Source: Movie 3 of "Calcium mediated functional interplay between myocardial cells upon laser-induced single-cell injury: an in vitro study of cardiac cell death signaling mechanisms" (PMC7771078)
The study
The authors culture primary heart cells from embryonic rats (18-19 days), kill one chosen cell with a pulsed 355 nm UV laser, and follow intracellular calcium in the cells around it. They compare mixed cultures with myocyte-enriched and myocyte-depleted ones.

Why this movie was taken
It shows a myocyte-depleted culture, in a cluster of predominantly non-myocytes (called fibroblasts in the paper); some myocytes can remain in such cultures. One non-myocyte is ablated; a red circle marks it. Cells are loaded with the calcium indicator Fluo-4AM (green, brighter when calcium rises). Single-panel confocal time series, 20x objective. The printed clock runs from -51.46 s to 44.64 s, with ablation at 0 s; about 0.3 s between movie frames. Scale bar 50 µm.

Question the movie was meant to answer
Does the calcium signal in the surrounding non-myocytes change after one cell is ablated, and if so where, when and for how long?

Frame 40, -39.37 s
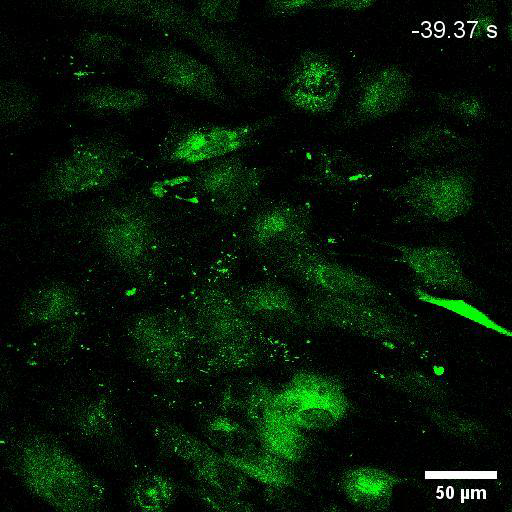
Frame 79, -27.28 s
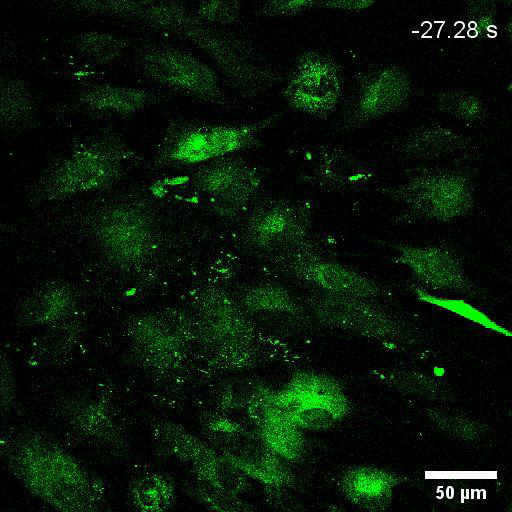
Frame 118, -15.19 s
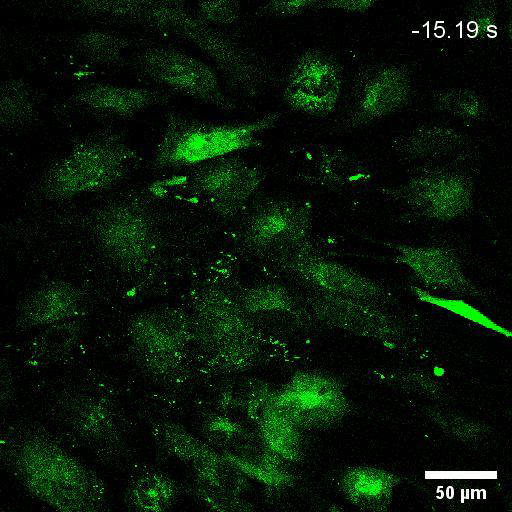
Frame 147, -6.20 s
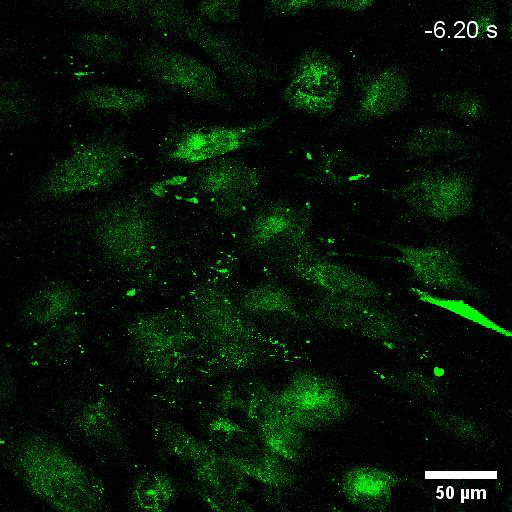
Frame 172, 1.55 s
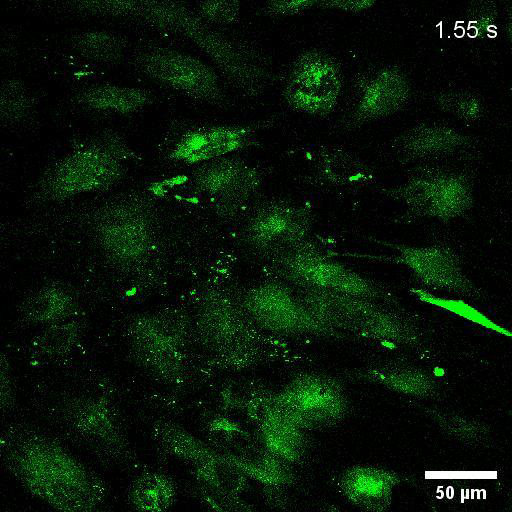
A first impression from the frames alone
The spontaneous oscillator appears to lose half a cycle across the injury. Seen: this cell pulses at about -35, -13, 20 and 41 s. The intervals are about 22, 33 and 21 s, so the interval spanning the ablation is about half a cycle too long. A pulse was due near 9 s, but the cell is dim from about 7 to 13 s. The notes call the rhythm largely independent of the wound because the two pairs match, but the middle interval contradicts this. The 20 s pulse is also stronger than the earlier two. Inference: the injury signal may have delayed or reset this cell's pacemaker by about 11 s, for example by partly emptying stores or inactivating IP3 receptors. Alternatively, the 20 s pulse was a late evoked response that restarted the clock. Only one interval precedes the injury, so plain irregularity is a real alternative.

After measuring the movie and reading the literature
Pulsing heart cell's rhythm slips around nearby injury
One slowly pulsing non-muscle heart cell left an unusually long gap between strong calcium pulses around the moment a cell 200 µm away was killed, but it gave a weak pulse just before the shot, and a second pulsing cell closer to the wound kept time across the shot and showed an equally long gap later, so the injury need not be the cause.

The tests that would settle cause cannot be run here: sham shots, long baselines and shots at several phases. The one control the movie offers speaks against an injury reset. A second slow oscillator, about 104 µm from the wound, peaks at -44.3, -19.5, 8.1 and 40.6 s. Its interval across the shot, 27.6 s, is ordinary, and its 32.5 s interval comes entirely afterwards. The long gap therefore spans the shot in 1 of 2 oscillators.

The reported cell, about 200 µm away, does show what the first reader described. Strong pulses peak at -34.6, -12.5, 20.2 and 41.6 s, giving intervals of 22.1, 32.7 and 21.4 s, with no pulse hidden near 9 s. The 20 s pulse is more than twice as tall as either earlier one, and narrower.

The reader missed a fifth event. A weak pulse begins near -6 s and peaks at -1.8 s, before the shot. It is present on every side of the cell and absent just above and below it. Counted as a cycle, it makes the intervals 22, 10.7, 22 and 21.4 s, so the rhythm would have slipped before the injury. Whether so weak a pulse resets the clock is untested.

Some evidence favours the injury. The cell falls to its lowest level between about -0.5 and 2.8 s, then climbs slowly into its largest pulse. But the fall follows a peak, its onset is not unusually sharp, and 456 distant blocks show no general step at t=0. One adjacent cell does brighten at t=0. Against fast gap-junction coupling, the paper reports no Cx43 between fibroblasts (Fig. 7b).

The 20 s pulse could instead be a late evoked response. Areas to the right and below rose at 5-6 and 9-11 s, this cell at 17-18 s, and other left-edge and upper-left areas at 16-18 s or later. The store-emptying idea lacks a visible earlier release in this cell.

The other files opened offer no usable non-myocyte oscillator. The paper describes a solitary wave and, in what I read, never mentions these rhythms; Fig. 6b apparently stops short of the reported cell. Killing one astrocyte is known to disturb its neighbours' oscillations, and irregular intervals are usual for spontaneous calcium spikes.

Verdict: the gap is real in one cell and its cause is undecided. I favour ordinary irregularity (65%) over a late evoked pulse (20%) or an injury delay (13%).

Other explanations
(1) The 20 s pulse is a late injury-evoked response that restarts the clock (about 20%). For: tallest and sharpest pulse; half-rise 17.1-18.3 s, while other left-edge and upper-left areas rise at 16-18 s and later. Against: areas just right and below rose at 5-6 and 9-11 s, so it is 7-12 s late beside them; another pulse follows 21.4 s later, which one evoked response would not give.
(2) The injury delayed or reset the pacemaker by about 11 s, the first reader's reading (about 13%). For: 32.7 s between intervals of 22.1 and 21.4 s; the drop near t=0 and slow ramp; no 9 s pulse. Against: 1 of 2 oscillators, with the nearer one unshifted; a weak pulse before the shot; no visible release near 6-10 s that could have emptied stores. The decisive tests (sham shots, long baselines, shots at several phases) cannot be run here.
(3) Imaging artefact (about 2%): static objects do not dim and neighbours differ.
(4) Fast electrical or mechanical coupling, as the route for rival 2. The adjacent cell (60,342) steps up 2.9 grey levels at t=0 (4.8 sd, largest in its trace), but 456 distant blocks show no excess of steps (0 up, 1 down), and Fig. 7b reports no Cx43 between fibroblasts.

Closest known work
Nearest: PMC9364045 (opened, passages). Laser killing of one astrocyte disrupts spontaneous calcium oscillations in surrounding cells within seconds: frequency 0.033 to 0.020 Hz, smaller and longer pulses, attributed to partly depleted stores. Same: single-cell laser kill, non-excitable oscillators. Differs: astrocytes and lasting slowing; in cell A the rhythm returns to about 21 s with taller, narrower pulses. Left as new: only a possible one-cycle phase shift in a cardiac non-myocyte, in 1 of 2 cells and not shown to be caused by injury.
PMC2917103 (opened, passages): random intervals in spontaneous astrocyte spikes; no injury.
PMC12341962 (opened, passages): thin and broad oscillations within one HEK293 trace; no injury.
PMC6409003 (opened, passages): wound-evoked oscillations in corneal endothelium, not a pre-existing rhythm.
PMC7771078 (source, opened): solitary wave in non-myocytes; interrupted beating in myocytes.

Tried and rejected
Against a reset: oscillator B shows no long interval across the shot. Against pure irregularity: A's two other strong intervals agree within 1 s. A hidden 9 s pulse: absent. The weak pre-shot peak as spill-over from surroundings: absent above and below the cell. Frame repeats, global dimming, focus, display: not supported. General instant response at a distance: a loose count gave 7 falling and 20 rising blocks, against pre-shot maxima of 28 and 17; a stricter test gave 0 up and 1 down of 456, while the same test finds A's visible steep fall at 21.7 s (10.7 sd). My first report called the other movies the only possible comparison; a survey of pre-shot pulses then found oscillator B in this movie. Two searches for phase resetting of calcium oscillations found no matching experiment.

